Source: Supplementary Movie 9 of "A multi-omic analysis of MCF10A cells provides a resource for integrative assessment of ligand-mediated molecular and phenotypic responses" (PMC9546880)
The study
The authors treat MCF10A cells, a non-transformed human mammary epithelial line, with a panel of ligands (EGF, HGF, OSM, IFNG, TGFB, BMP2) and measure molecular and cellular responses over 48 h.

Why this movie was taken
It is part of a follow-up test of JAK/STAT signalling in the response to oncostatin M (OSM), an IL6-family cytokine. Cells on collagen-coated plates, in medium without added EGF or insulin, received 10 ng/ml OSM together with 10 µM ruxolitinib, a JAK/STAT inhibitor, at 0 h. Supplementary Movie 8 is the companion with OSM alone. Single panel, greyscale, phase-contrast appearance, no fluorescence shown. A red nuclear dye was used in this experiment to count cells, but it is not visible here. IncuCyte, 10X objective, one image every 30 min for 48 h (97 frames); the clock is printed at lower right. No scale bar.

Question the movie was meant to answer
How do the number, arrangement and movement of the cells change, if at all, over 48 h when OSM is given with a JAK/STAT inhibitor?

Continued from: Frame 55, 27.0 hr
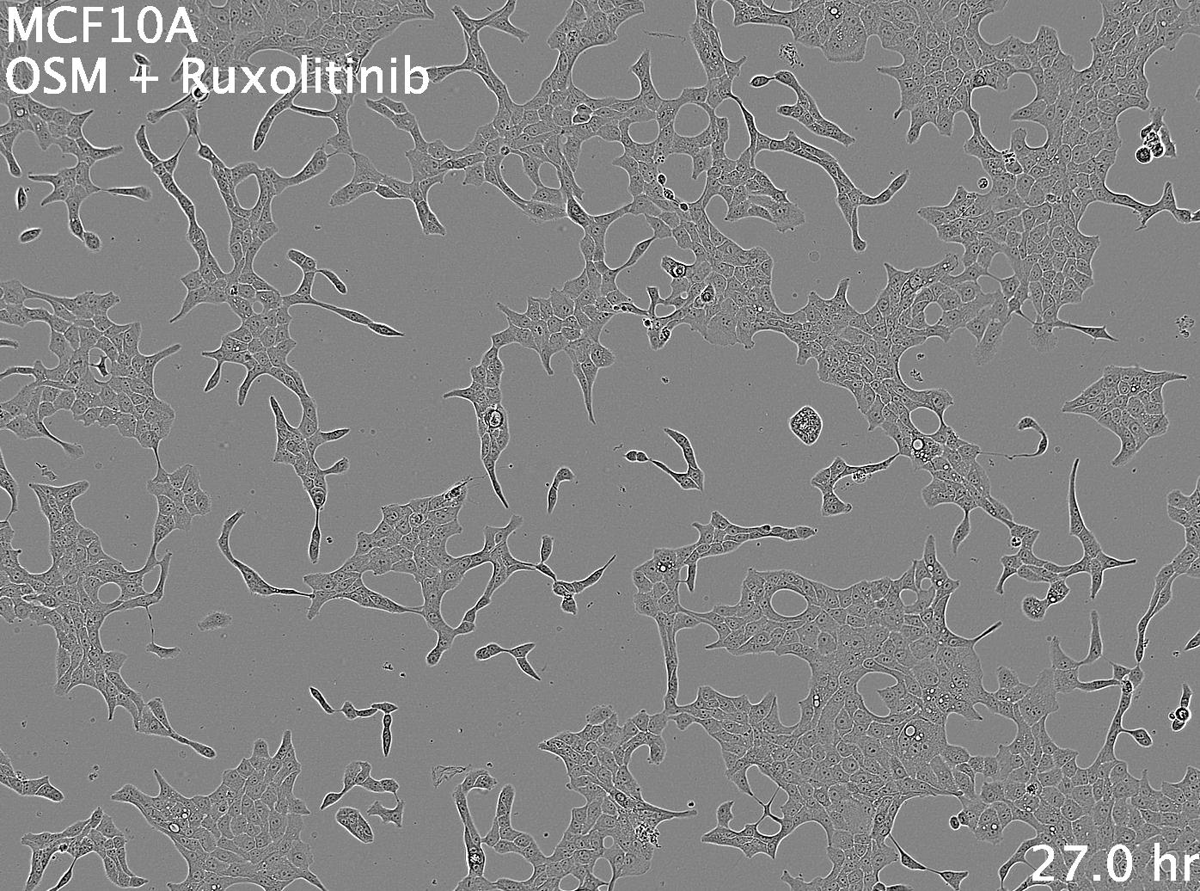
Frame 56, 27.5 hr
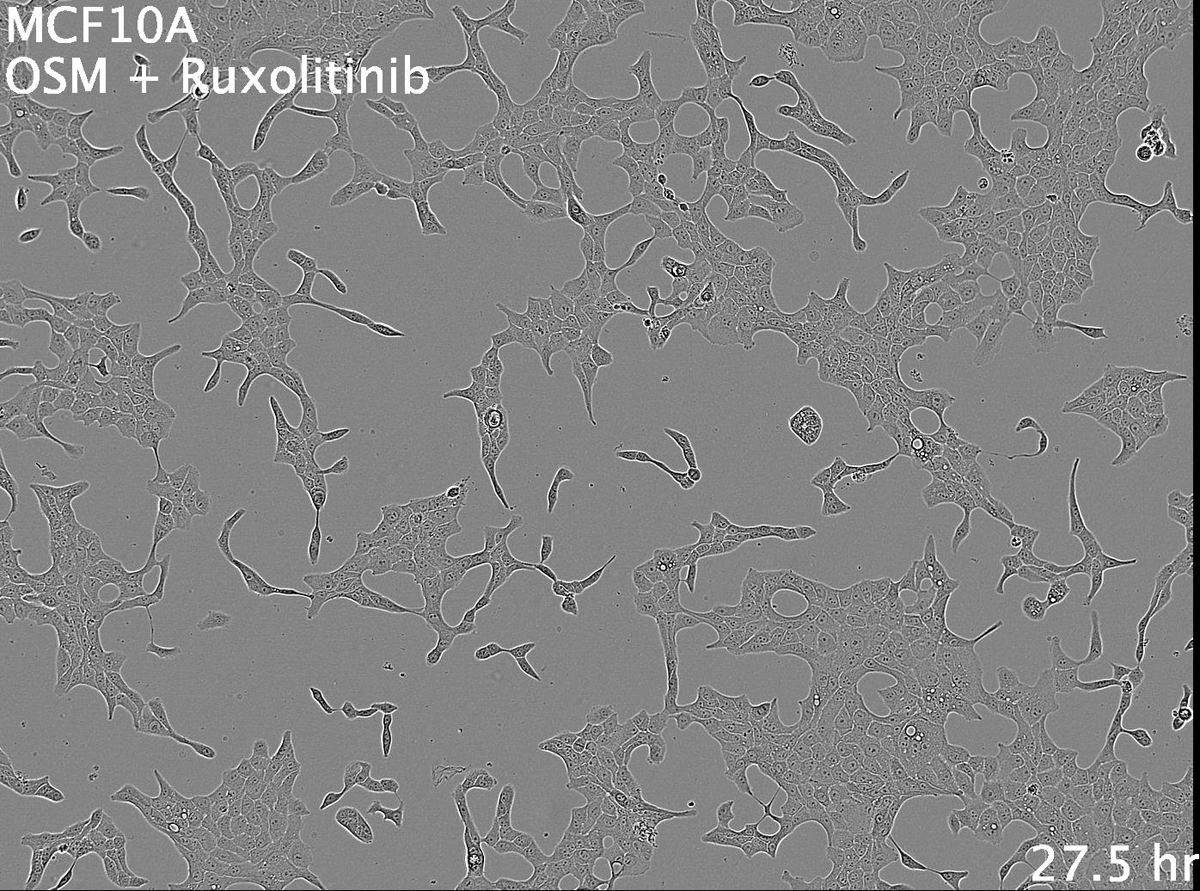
The MCF10A network is essentially holding its form over this half hour, extending the quieter phase described at 27 h. The right-hand island keeps its shape, the holes within the joined sheets stay open, and the curled pair outside the central sheet remains attached by its thin tether. Traction and junctional resistance therefore still look nearly balanced.

The clearest change is in the small V-shaped group in the central open space, where the cell cycle is running. The compact end doublet of 27 h flattens into two spindle cells lying in line, as daughters do when they respread after cytokinesis. The cell at the bend has meanwhile rounded up with a dark midline band, resembling a metaphase plate, so a second cell of this small group is probably in mitosis. A group of a few cells with free edges can thus still divide without added EGF or insulin.

Dense bodies remain in the upper colony, suggesting that probable dead cells have not been cleared. No compaction or wholesale scattering appears with ruxolitinib present.

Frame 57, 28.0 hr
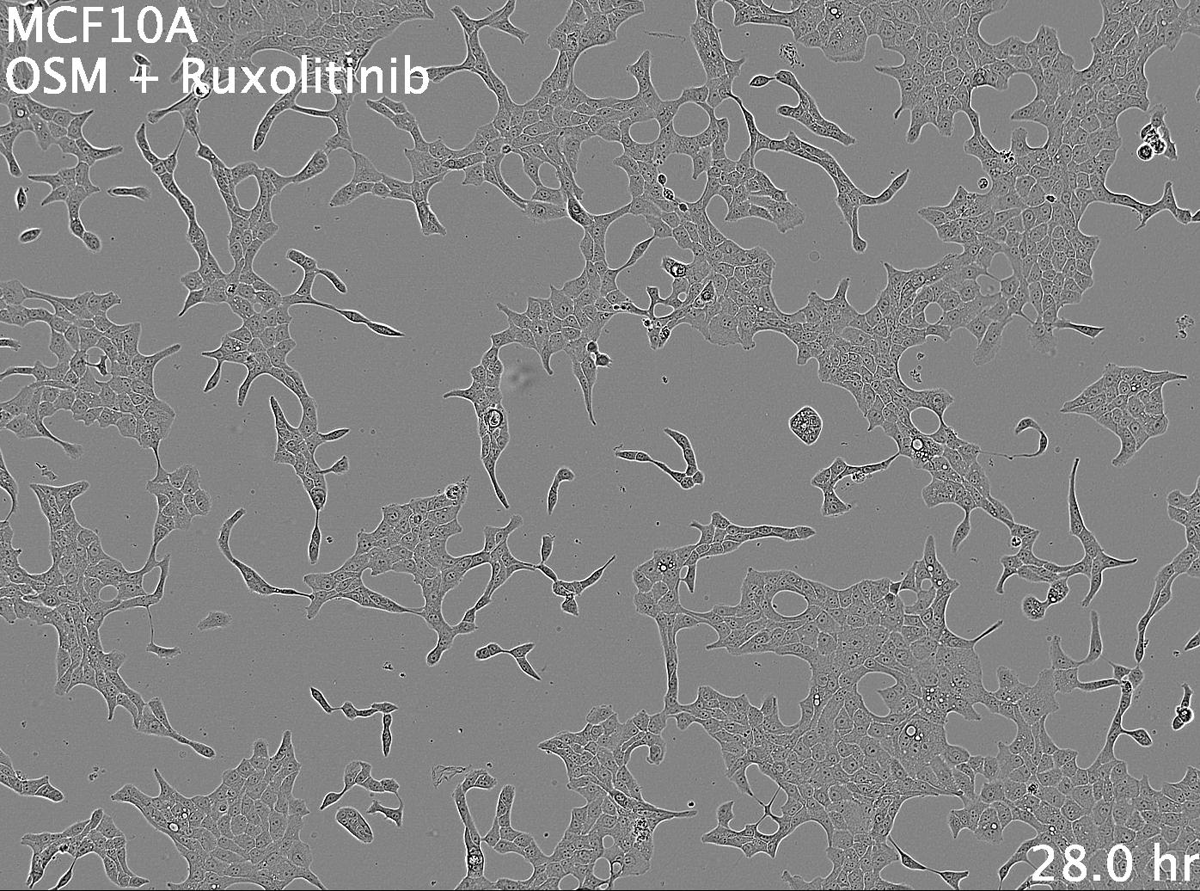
The MCF10A network stays quiet for another half hour: the right-hand island, the small holes within the sheets and the thin tether to the curled pair all persist. Cell traction and junctional resistance therefore still look nearly balanced across most colonies.

Local exceptions show that this balance is not uniform. At the upper left, the end cell of a branched group appears to separate from its arm and now lies alone as a short spindle, probably because its narrow junction gave way under tension. On the downward spike of the upper central colony, two small, dense, rounded bodies appear where cells were flat. A recent division could produce this pair within 30 min, but rounding before death could too; respreading or fragmentation would separate these readings.

At the bend of the V-shaped group, the cell that had rounded with a midline band is replaced by two flatter cells sharing a straight border, so it has completed mitosis between attached neighbours. Neither general scattering nor compaction has appeared with ruxolitinib present.

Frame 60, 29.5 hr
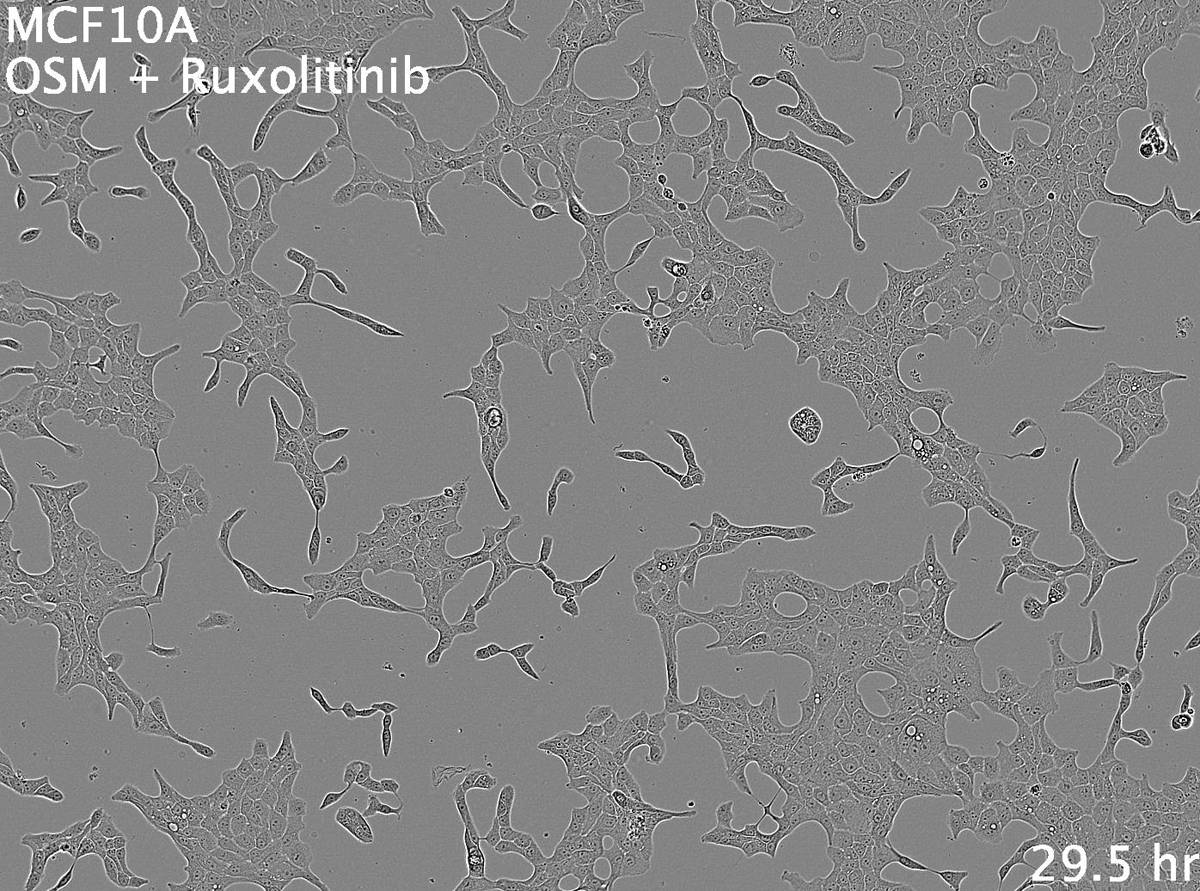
The MCF10A network holds its form while individual cells still cycle, so low mobility is not the same as arrest. On the downward spike of the upper central colony, the two dense bodies from 28 h flatten back into the spike by 29 h without leaving fragments. That favours a completed division over the death I left open. A cell in the upper-left branched colony is a doublet at 28.5 h and has flattened by 29 h, and one in the left sheet rounds at 29 h and is much less dense by 29.5 h; both are probably mitoses. Another rounds beside the upper colony at 29.5 h with a dark midline band, as in metaphase.

The two cells of the curled pair beside the right-hand island draw apart as small spindles by 29 h, but a fine curved thread still joins them. At the top left, a flat cell that held cords to two branched arms shrinks to a dense, irregular body by 29 h, and both cords have let go by 29.5 h. It is probably dying, and its loss removes the anchor the cords pulled on.

Elsewhere the central branched colony and its cords barely move, so traction and adhesion still look balanced, with no general scattering or compaction under ruxolitinib.

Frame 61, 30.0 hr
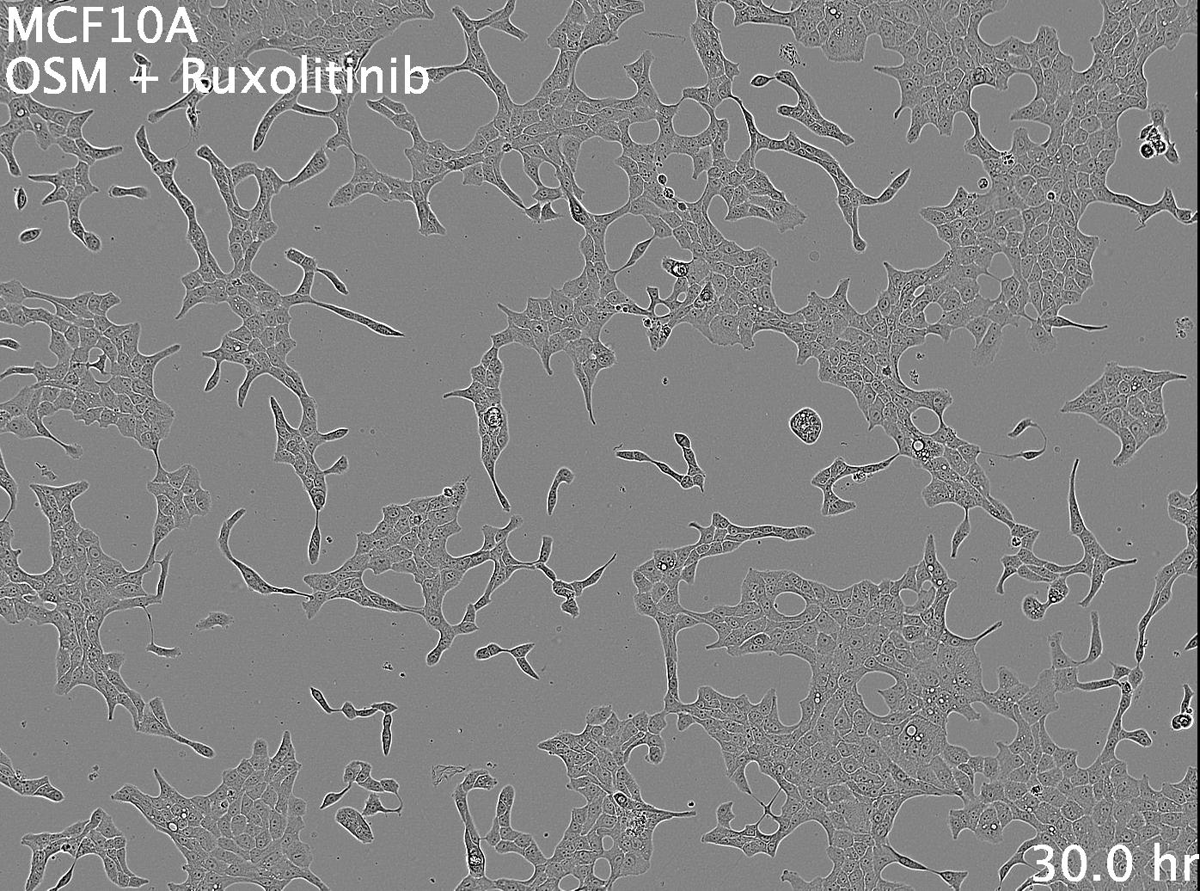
The MCF10A network keeps its overall form for another half hour, with the right-hand island and the holes in the neighbouring sheet almost unchanged. Broad, thin lamellae still fan out from cells along that sheet's lower margin, so the cells can probably still protrude but make little net advance while neighbours hold them back.

The curled pair beside the island stays joined by its fine thread and tethered to the colony. The lower cell lengthens along the thread, as expected if it is respreading under tension. The two were born together at about 11 h, so the thread is either a junction stretched between sisters or a persistent bridge between them.

The cell that rounded beside the upper colony at 29.5 hr is now two cells side by side, so it completed mitosis within 30 min. Within the sheet, near its concave edge, one flat cell becomes small and dark; either it is entering mitosis or it is beginning to die. Nothing indicates collective compaction or scattering.

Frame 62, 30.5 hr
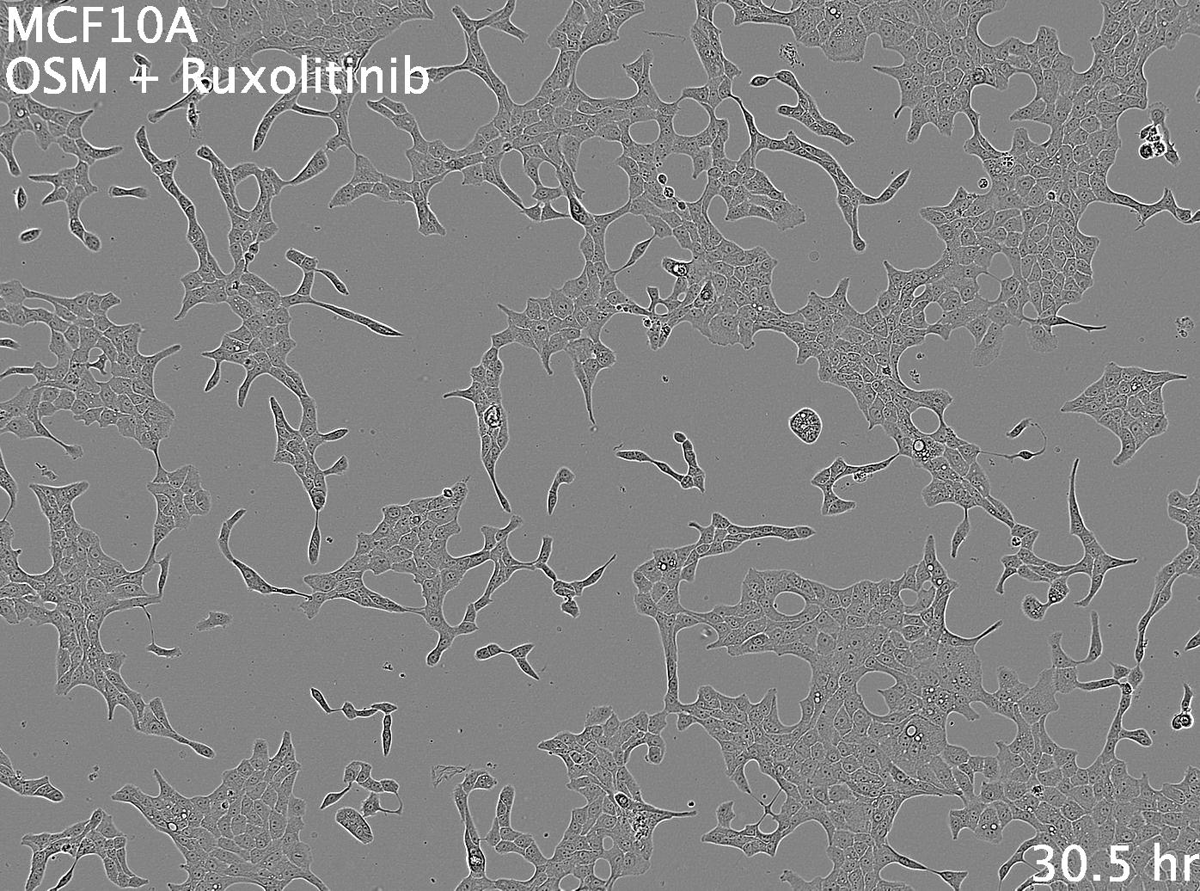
The MCF10A network stays mechanically quiet for another half hour: the right-hand island, the sheet holes and the fan-shaped lamellae along the sheet's lower margin keep their places.

The main local change is in the tethered pair beside the island. The thread between the two cells becomes thinner, and the lower cell gathers into a compact body with fine processes at both ends, while its tether to the colony holds. The lengthening I noted at 30 h therefore did not continue. Actomyosin contraction probably pulls the cell body in while residual adhesions or a membrane bridge keep it anchored.

The small, dark cell within the sheet stays condensed and irregular, without resolving into two daughters. Mitoses seen earlier in this movie produced daughters within about an hour, so this leans toward death, although a slow mitosis is still possible. The beaded, granular material at the base of the bottom central colony's side spike is the debris clump the colony caught near 10 h, so it is a lingering remnant and not a fresh loss. No general scattering or compaction appears under ruxolitinib.

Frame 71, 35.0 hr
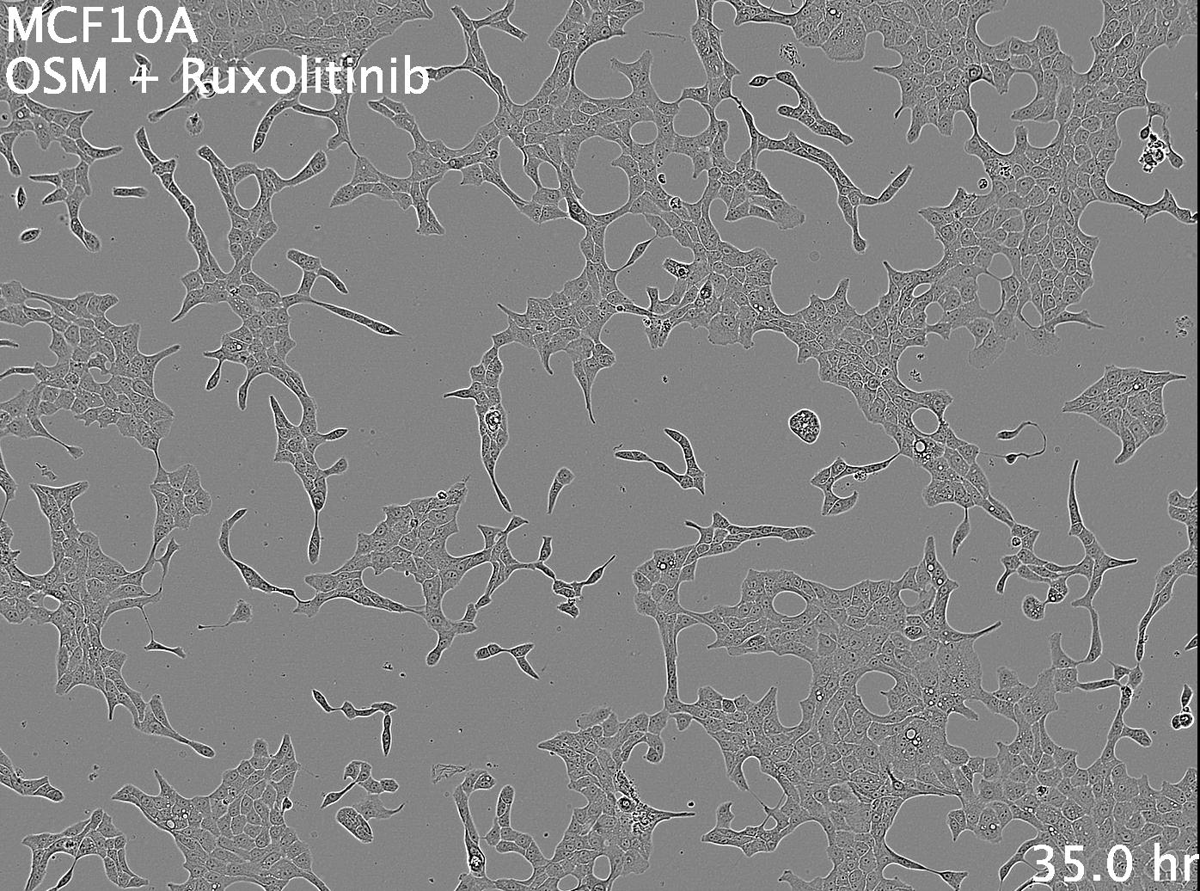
The MCF10A network stays slow over these 4.5 hours, but cells at its margins keep reshaping. At the lower edge of the upper-right sheet, a dense spindle flattens by about 33 h into a longer tapered cell, and gaps open or widen beside it. Edge cells probably pull outward while their remaining contacts hold, so the sheet becomes more perforated but does not scatter.

New links can still form. At the right, an upright arm from the margin below meets a downward arm of the branched chain by about 32.5 h, and the two hold as a continuous cord to 35 h. Crawling and junction formation therefore persist where two tips lie close together.

The tethered pair beside the island stays joined by a long, looped thread, and a fine strand still ties it to the neighbouring colony. The V-shaped group changes little after its two divisions.

In the bottom central colony, a new strip of dense, beaded material appears above the side spike by 35 h, beside the old debris clump, suggesting that another cell is breaking down. The bright clump at the upper right also becomes more irregular and fragmented. The right-hand island barely changes, so no OSM-driven compaction is evident with ruxolitinib.

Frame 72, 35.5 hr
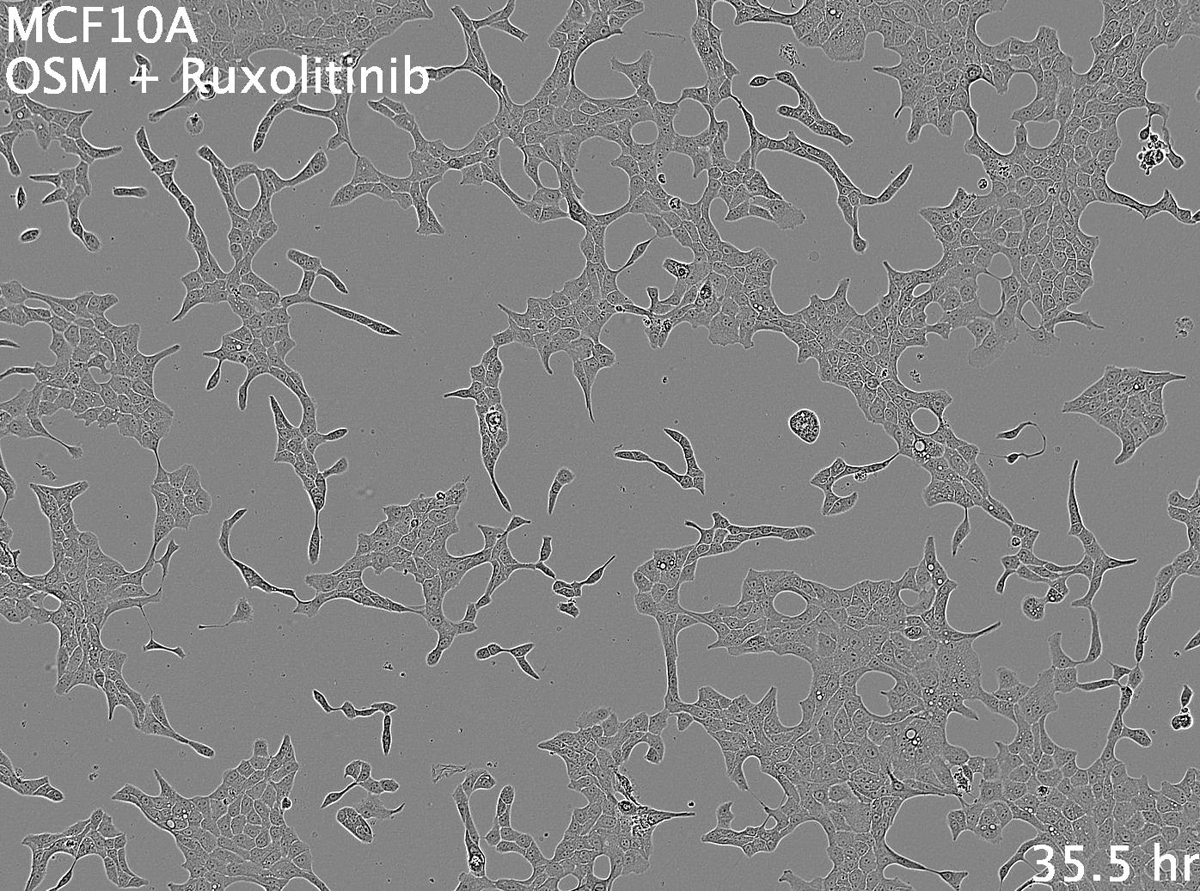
The MCF10A network stays nearly stationary for another half hour. The right-hand island, the gaps in the neighbouring sheet and the thin lamellae fanning from its lower margin all keep their places, so protrusion and junctional restraint still look balanced.

The tethered pair beside the island is the local exception. Its upper cell lengthens along the looped thread by about a quarter while the lower one stays compact, probably respreading under tension rather than parting from its partner. The fine strand from the lower cell to the neighbouring colony still holds.

Deep in the lower right of the large sheet, a patch of granular, beaded material appears where cells looked flat, suggesting that a cell is fragmenting, probably by apoptosis. Its neighbours remain joined around it. Death therefore continues inside cohesive sheets, but its cause, whether ruxolitinib, missing growth factors or normal turnover, cannot be told here.

